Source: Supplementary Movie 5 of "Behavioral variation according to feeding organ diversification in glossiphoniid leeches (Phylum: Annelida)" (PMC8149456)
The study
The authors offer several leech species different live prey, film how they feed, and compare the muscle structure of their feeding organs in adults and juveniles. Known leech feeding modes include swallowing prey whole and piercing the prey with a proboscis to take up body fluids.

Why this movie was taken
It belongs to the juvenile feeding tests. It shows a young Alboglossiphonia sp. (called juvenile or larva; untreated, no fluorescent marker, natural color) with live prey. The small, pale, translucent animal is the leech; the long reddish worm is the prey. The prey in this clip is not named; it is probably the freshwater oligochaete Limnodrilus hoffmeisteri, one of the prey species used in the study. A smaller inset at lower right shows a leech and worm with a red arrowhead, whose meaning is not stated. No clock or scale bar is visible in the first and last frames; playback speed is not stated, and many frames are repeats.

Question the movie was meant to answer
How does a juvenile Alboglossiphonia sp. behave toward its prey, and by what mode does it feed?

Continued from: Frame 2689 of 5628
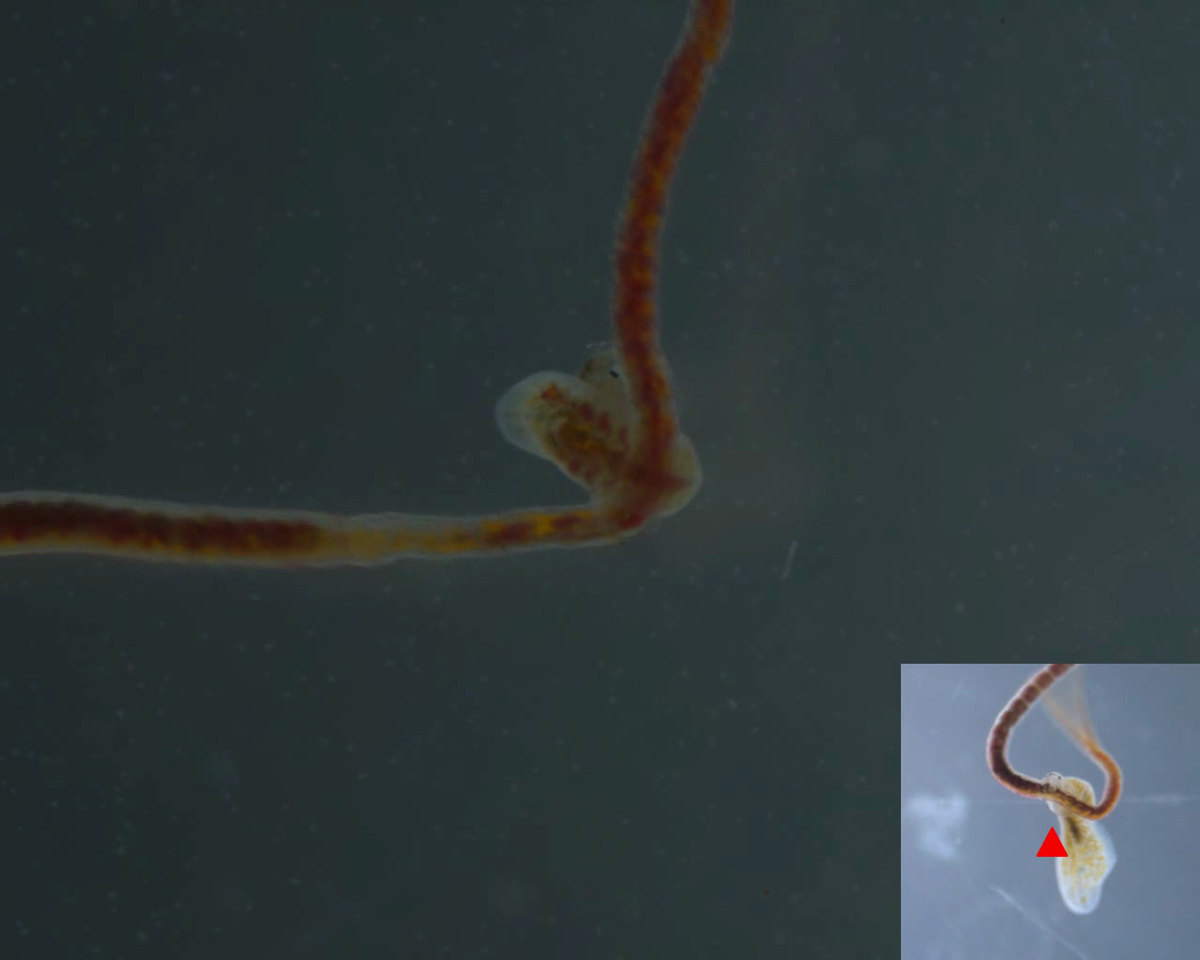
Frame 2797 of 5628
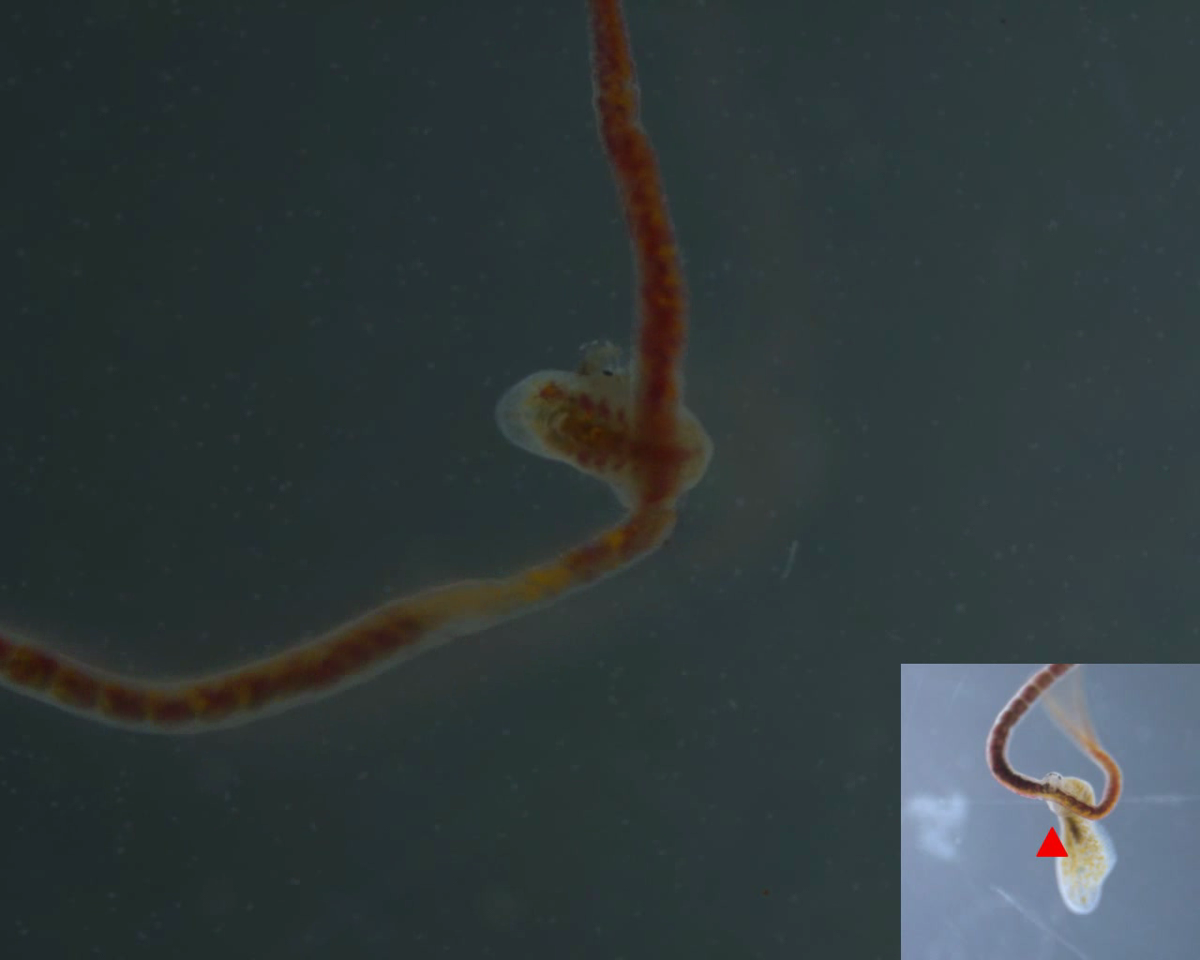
The leech's body springs back as the worm's pull eases, showing that the earlier distortion was elastic and its hold was not lost. Its folded flank opens, the gripping region rounds out, and the crop branches spread again into pairs along the midline. This reversal supports bending, rather than filling or emptying, as the cause of their crowded look.

The worm swings quickly at first, drifts more slowly, then flexes again into a shallow wave. Its straight column of dark contents breaks back into segmental beads as longitudinal muscle probably shortens it. The length across the grip also changes its curve, so neither side is paralysed.

The pale stretch and the darker part beside the leech both shorten, bringing the sharp boundary closer to the grip. The pale segments still do not refill, so slack recoil explains this better than swallowing or renewed loss of contents. No proboscis is visible, and the feeding mode remains unproven.

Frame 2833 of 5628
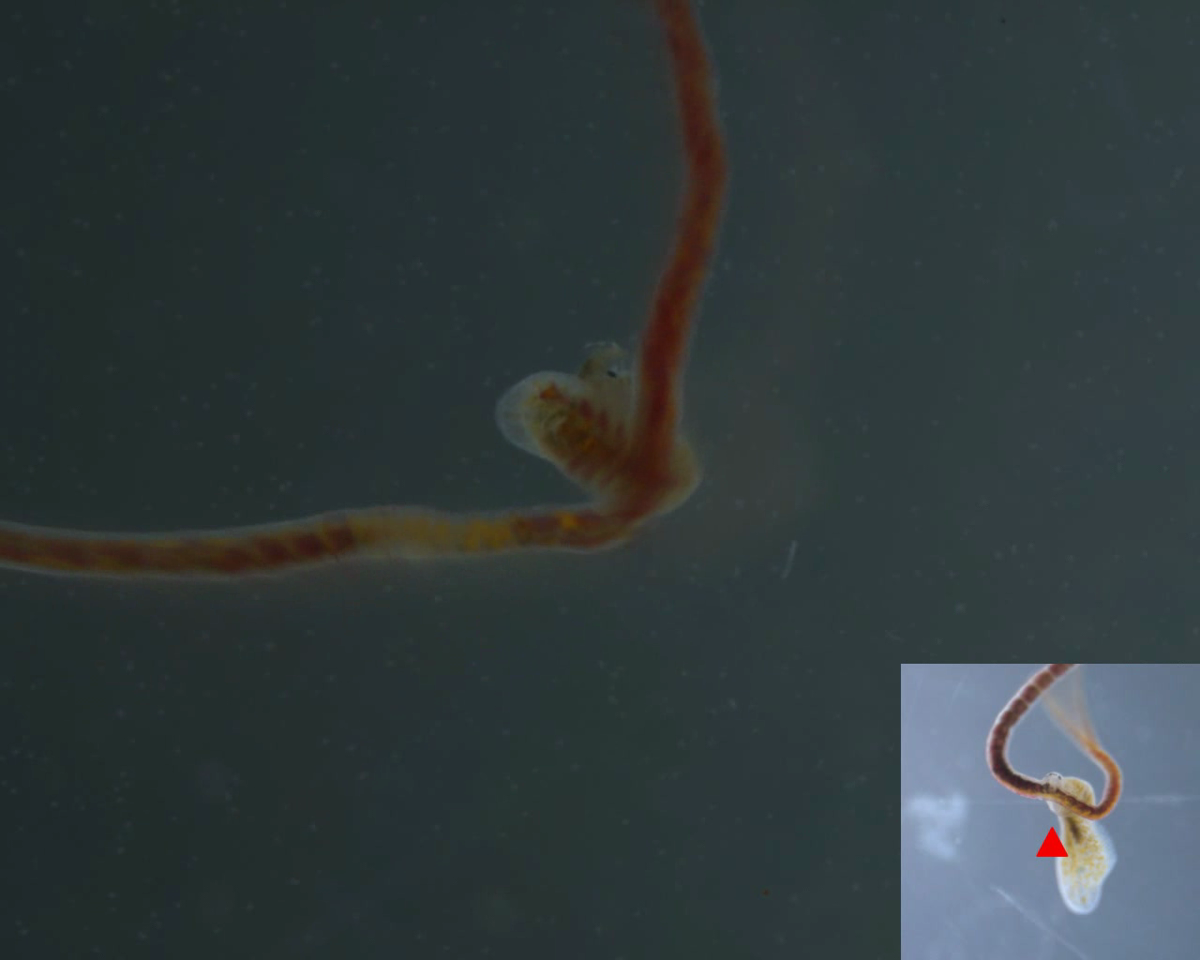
The worm makes another fast pull, and the leech again yields without losing its hold. One free length whips sideways first, fast enough that the blur makes its segments look falsely broad, and settles nearly straight. The length across the grip swings away from the leech's free end slightly later. This sequence could mean that nerve signals still pass the gripped region, but the first jerk could also have tugged the other side along.

As the load rises, the leech's gripping region is drawn toward the straightened length and its crop branches tilt and crowd, while its broad free end stays fixed. This repeats the earlier reversible distortion, so it is no evidence of filling.

The worm's pale stretch is now nearly as wide as its neighbours yet lacks their dark contents, so it is not permanently collapsed. Coelomic fluid may still support it, which favours displaced or lost gut contents or blood over complete drainage. No proboscis or swallowing is visible.

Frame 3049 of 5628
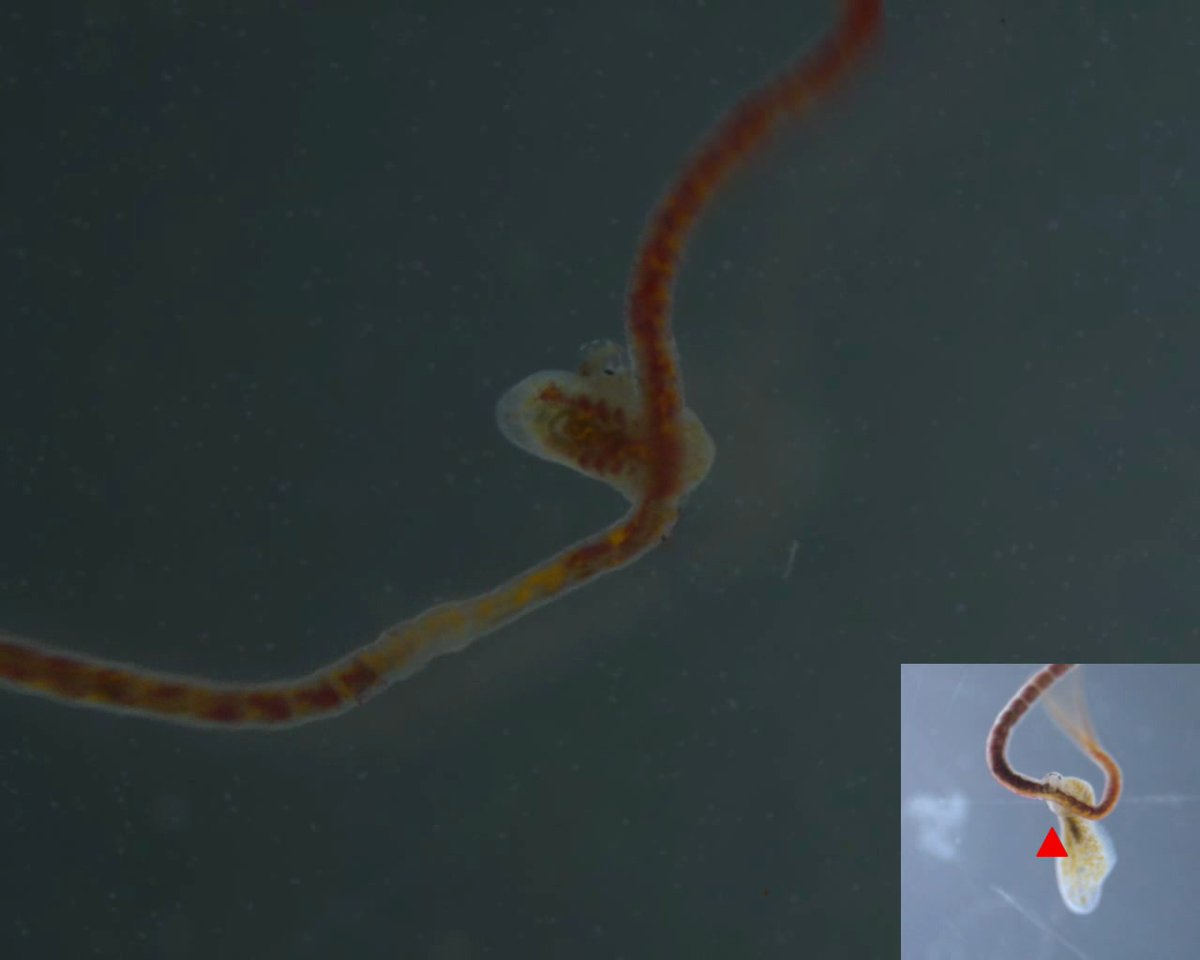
The leech recoils again as the sideways pull slackens, and its hold survives another whip by the prey. The gripping region rounds out beside the worm and the crop branches spread back into pairs while the broad free end stays put, so this second reversal again points to elastic bending rather than filling. The pigmented midline column in the bent front part, however, fades until it can hardly be seen beyond the worm. Its contents may have moved back into the crop, or the new posture may hide it behind the prey.

The worm's two lengths now act differently. One kinks and lashes through a fast, blurred sweep, then settles into a smooth curve. The other sags gradually into a shallow bend, its dark contents breaking into segmental blocks as longitudinal muscle probably shortens it. Each side can therefore move without a matching jerk in the other, though this does not show whether nerve signals cross the grip.

The pale stretch shortens, then draws out again without regaining its dark contents. Its wrinkled, translucent wall finally surrounds a narrower yellowish core, probably gut with chloragogen, so it is not completely emptied. Neither proboscis nor swallowing is visible.

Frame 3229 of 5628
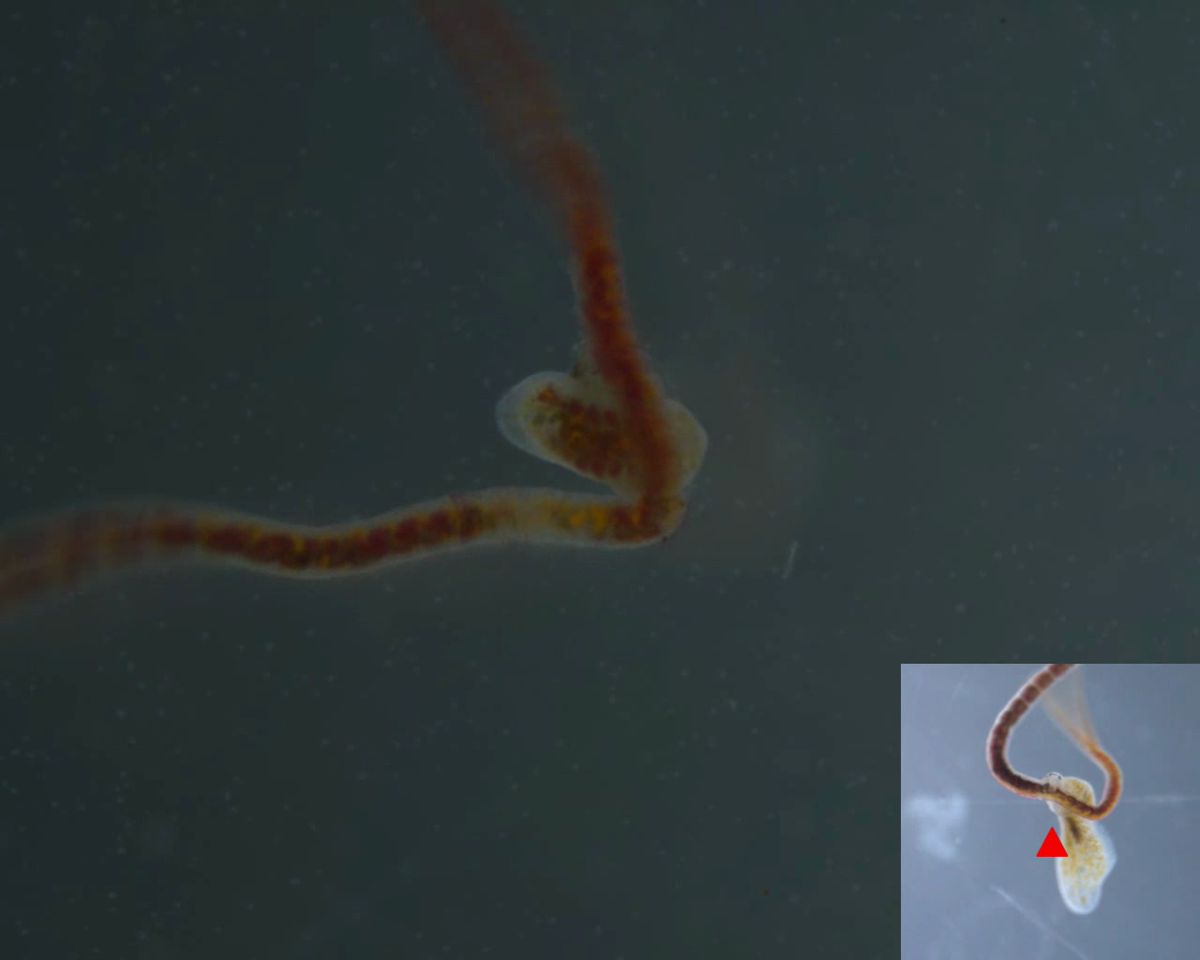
The leech holds its grip while the worm shortens and reorients on both sides of it. One length flattens its deep bend and swings toward the leech, its dark contents dividing into close segmental blocks as longitudinal muscle probably contracts, before a shallow wave forms. The other length straightens gradually, then swings faster across the leech late in the interval. The prey is still not paralysed, and the leech's free end stays anchored.

The pale segments shorten too: the boundary with the dark contents ends at roughly half its earlier distance from the grip. As they shorten, their wall loses its wrinkles and they become about as wide as their neighbours. Shortening with widening is what a fluid-filled segment would do, so my earlier picture of deflated segments looks too strong; displaced or lost pigmented contents, with some coelomic fluid retained, fits better. The same contraction explains the boundary's approach without swallowing.

The crop branches do not clearly enlarge, and no proboscis is visible.

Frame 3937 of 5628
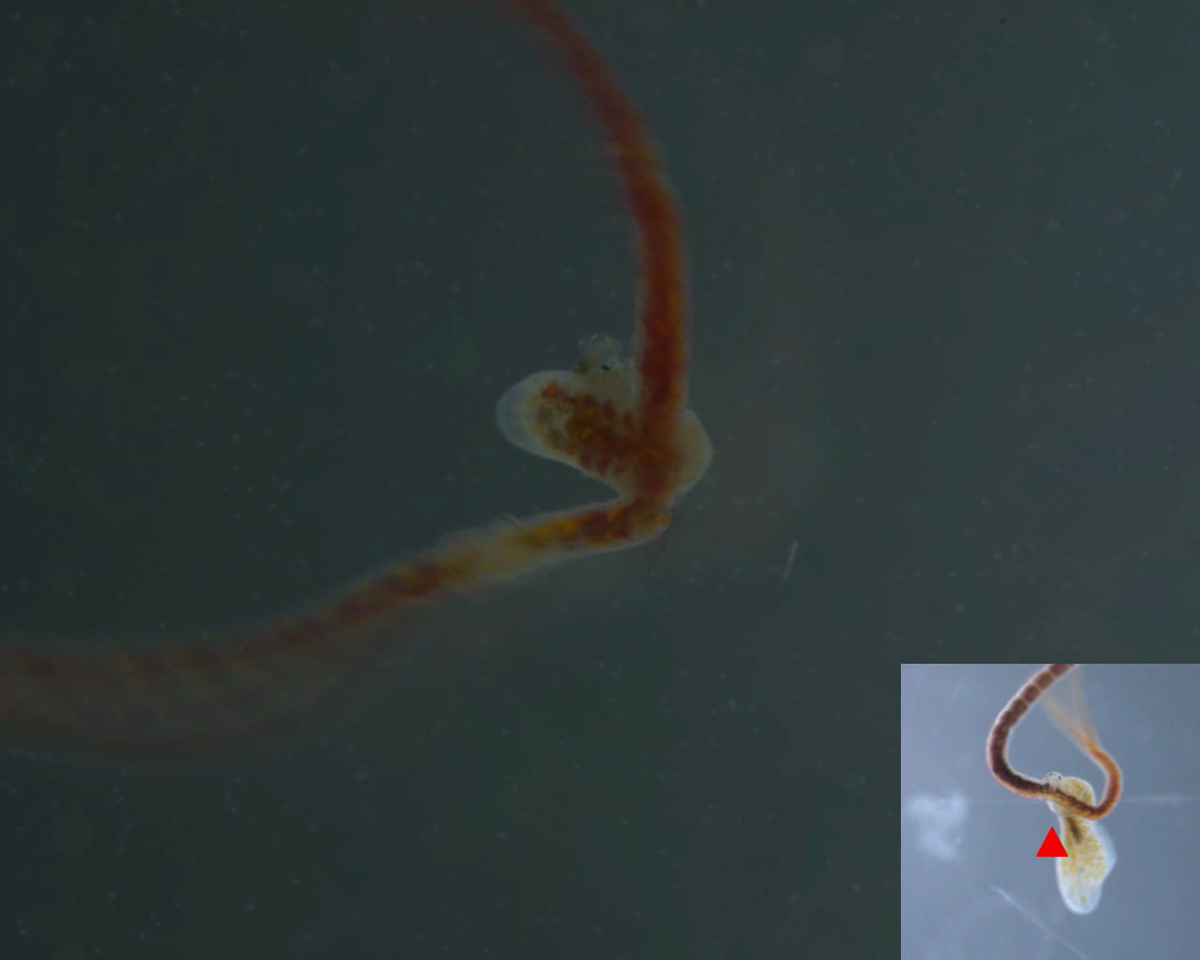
The leech withstands two more rounds of pulling without losing its hold. The worm's length with the pale stretch swings away and back twice, bunching into shorter, dark-beaded segments after the first swing and drawing out thin during the second. It ends in another fast, blurred sweep. The length across the grip kinks and straightens in turn, and its intact end repeatedly comes into view, so body-wall muscle still works on both sides and no progressive weakening is evident.

The pale segments wrinkle and stretch, shorten, then lengthen again, but never regain their dark contents. Fine projections from their wall are probably chaetae. The boundary's earlier approach to the grip reverses, which supports contraction over swallowing.

The small translucent knob with a dark mark and beaded rim stays exposed beside the trunk, joined to it by a wedge of pale tissue without crop pouches. It could be the head, folded back from the bend, or a sucker carrying debris. The lobe with paired spots that lay on the other side remains hidden, so the mouth's position stays uncertain. The crop branches crowd briefly and spread again, without clear filling, and no proboscis is visible.

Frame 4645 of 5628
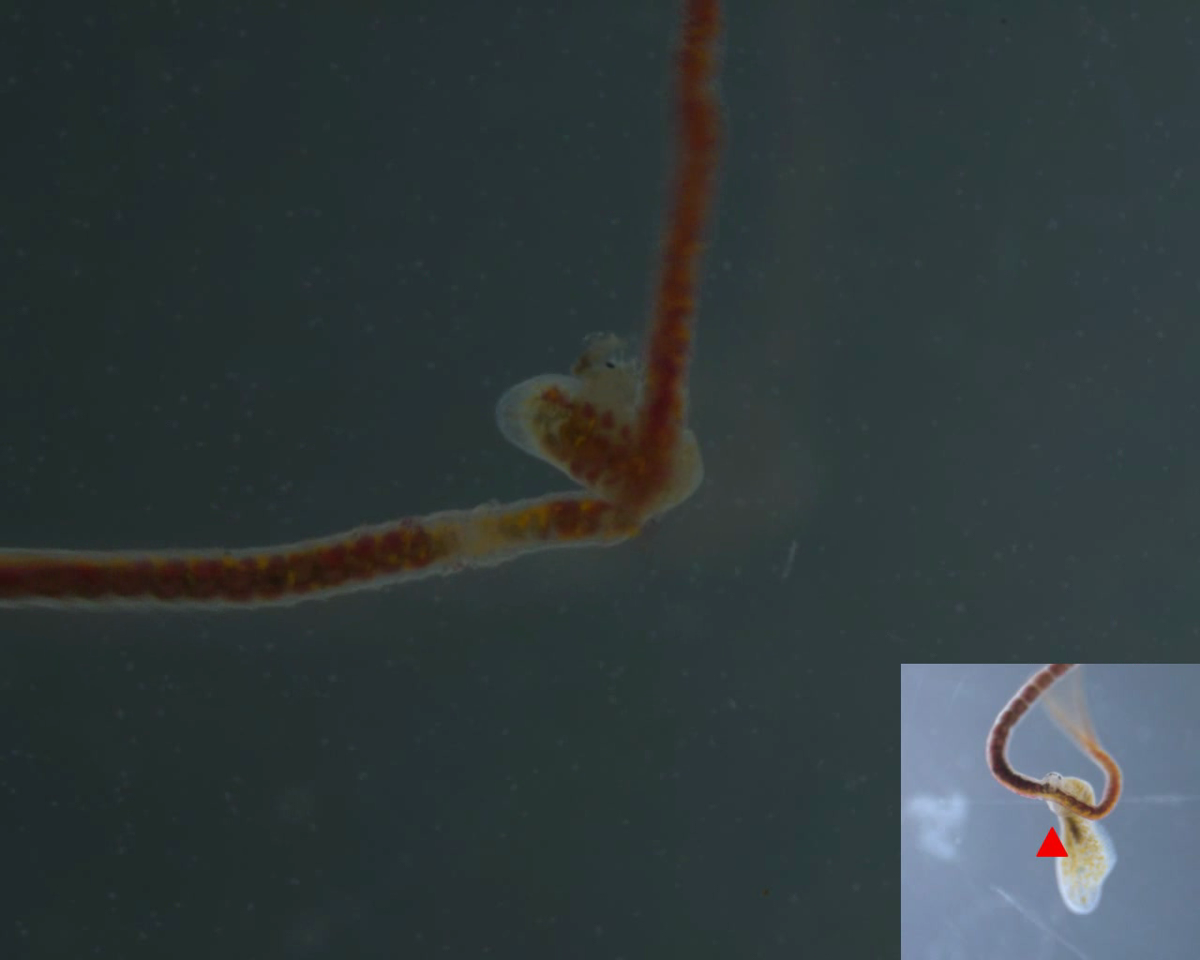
The leech holds firm through three repeated pulls, each of which stretches the worm's pale segments and then lets them recoil. When stretched, these segments thin to a wrinkled, translucent tube around a yellowish core, and their boundary with the dark contents moves to roughly twice its shortened distance from the grip. It returns each time, so there is no net swallowing. During the middle pull, neighbouring segments stay plump and beaded while the pale ones draw out, so the pale region yields more easily. Local muscle injury or reduced fluid pressure could explain that, but neither is shown.

Across the grip, the worm's intact tip briefly curls into view before that length extends again, probably by circular muscle squeezing the coelom. Both sides remain active.

The leech's broad end and speck-bearing knob barely move. The knob makes no visible contact with prey, leaving its identity uncertain. The crop branches show no progressive filling, and no proboscis is visible, so restraint is clear but fluid feeding remains unproven.

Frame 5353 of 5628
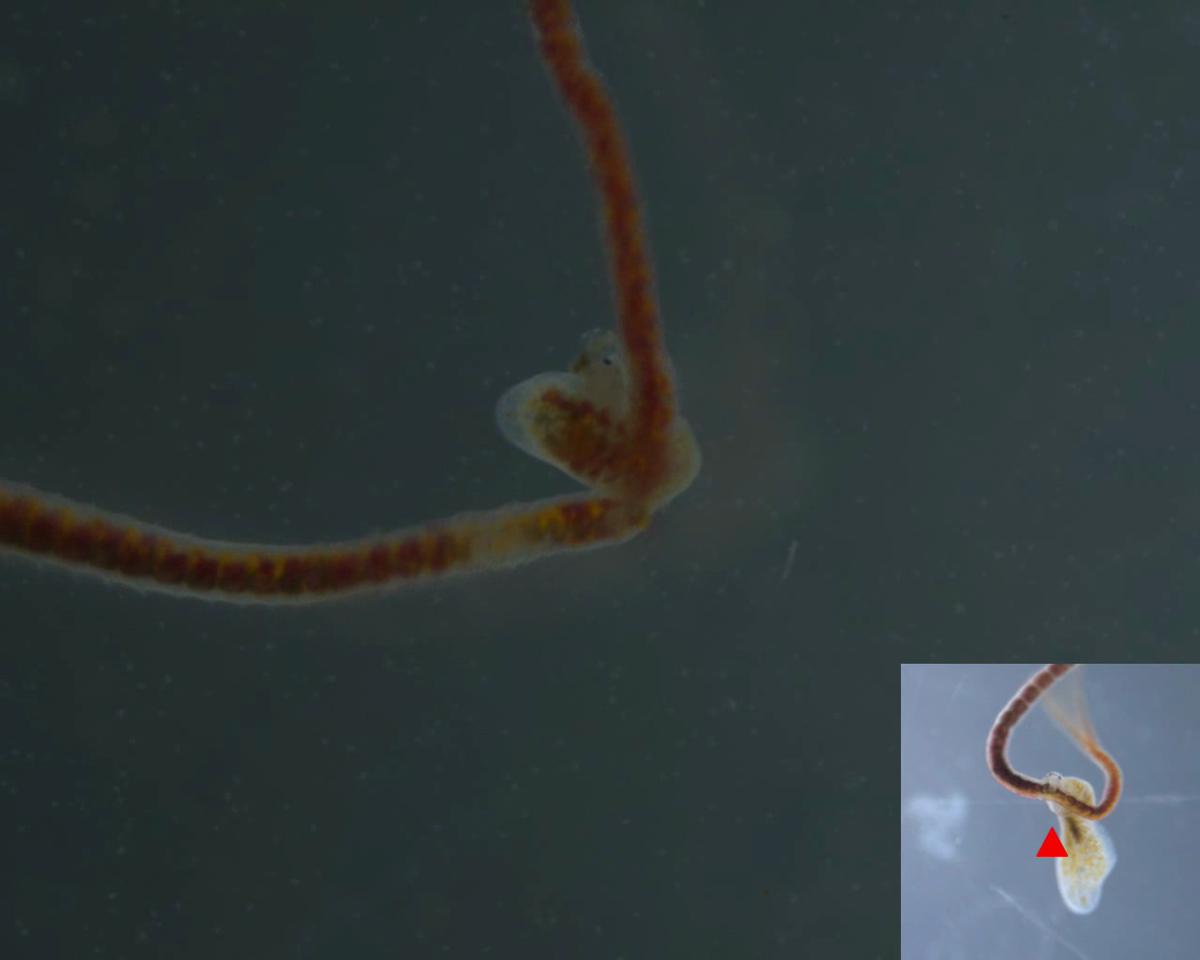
The leech still restrains an active worm, and repeated stretching brings no lasting change in the prey. The length with the pale stretch draws out and shortens three times, bending to one side and then the other, while the length across the grip swings in and out of focus. Alternating circular and longitudinal muscle contraction probably drives this, so the worm shows no clear fatigue or paralysis.

At each shortening the boundary of the dark contents returns to nearly the same distance from the grip, and the pale stretch ends about as long as it began. The worm is therefore not being swallowed, and any emptying is not visibly spreading; slower fluid loss cannot be excluded.

During the last stretch the dark contents separate into blocks while the segments are thin, so I was too quick to read such blocks as shortening alone; septa probably keep the contents divided in both states.

The leech's broad end stays anchored while the crop beside it becomes more uniformly pigmented, its strongly pigmented area growing by roughly a fifth. Uptake would do this, but the leech is also drawn up shorter, which packs the pouches together, so filling remains possible rather than shown. No proboscis is visible.

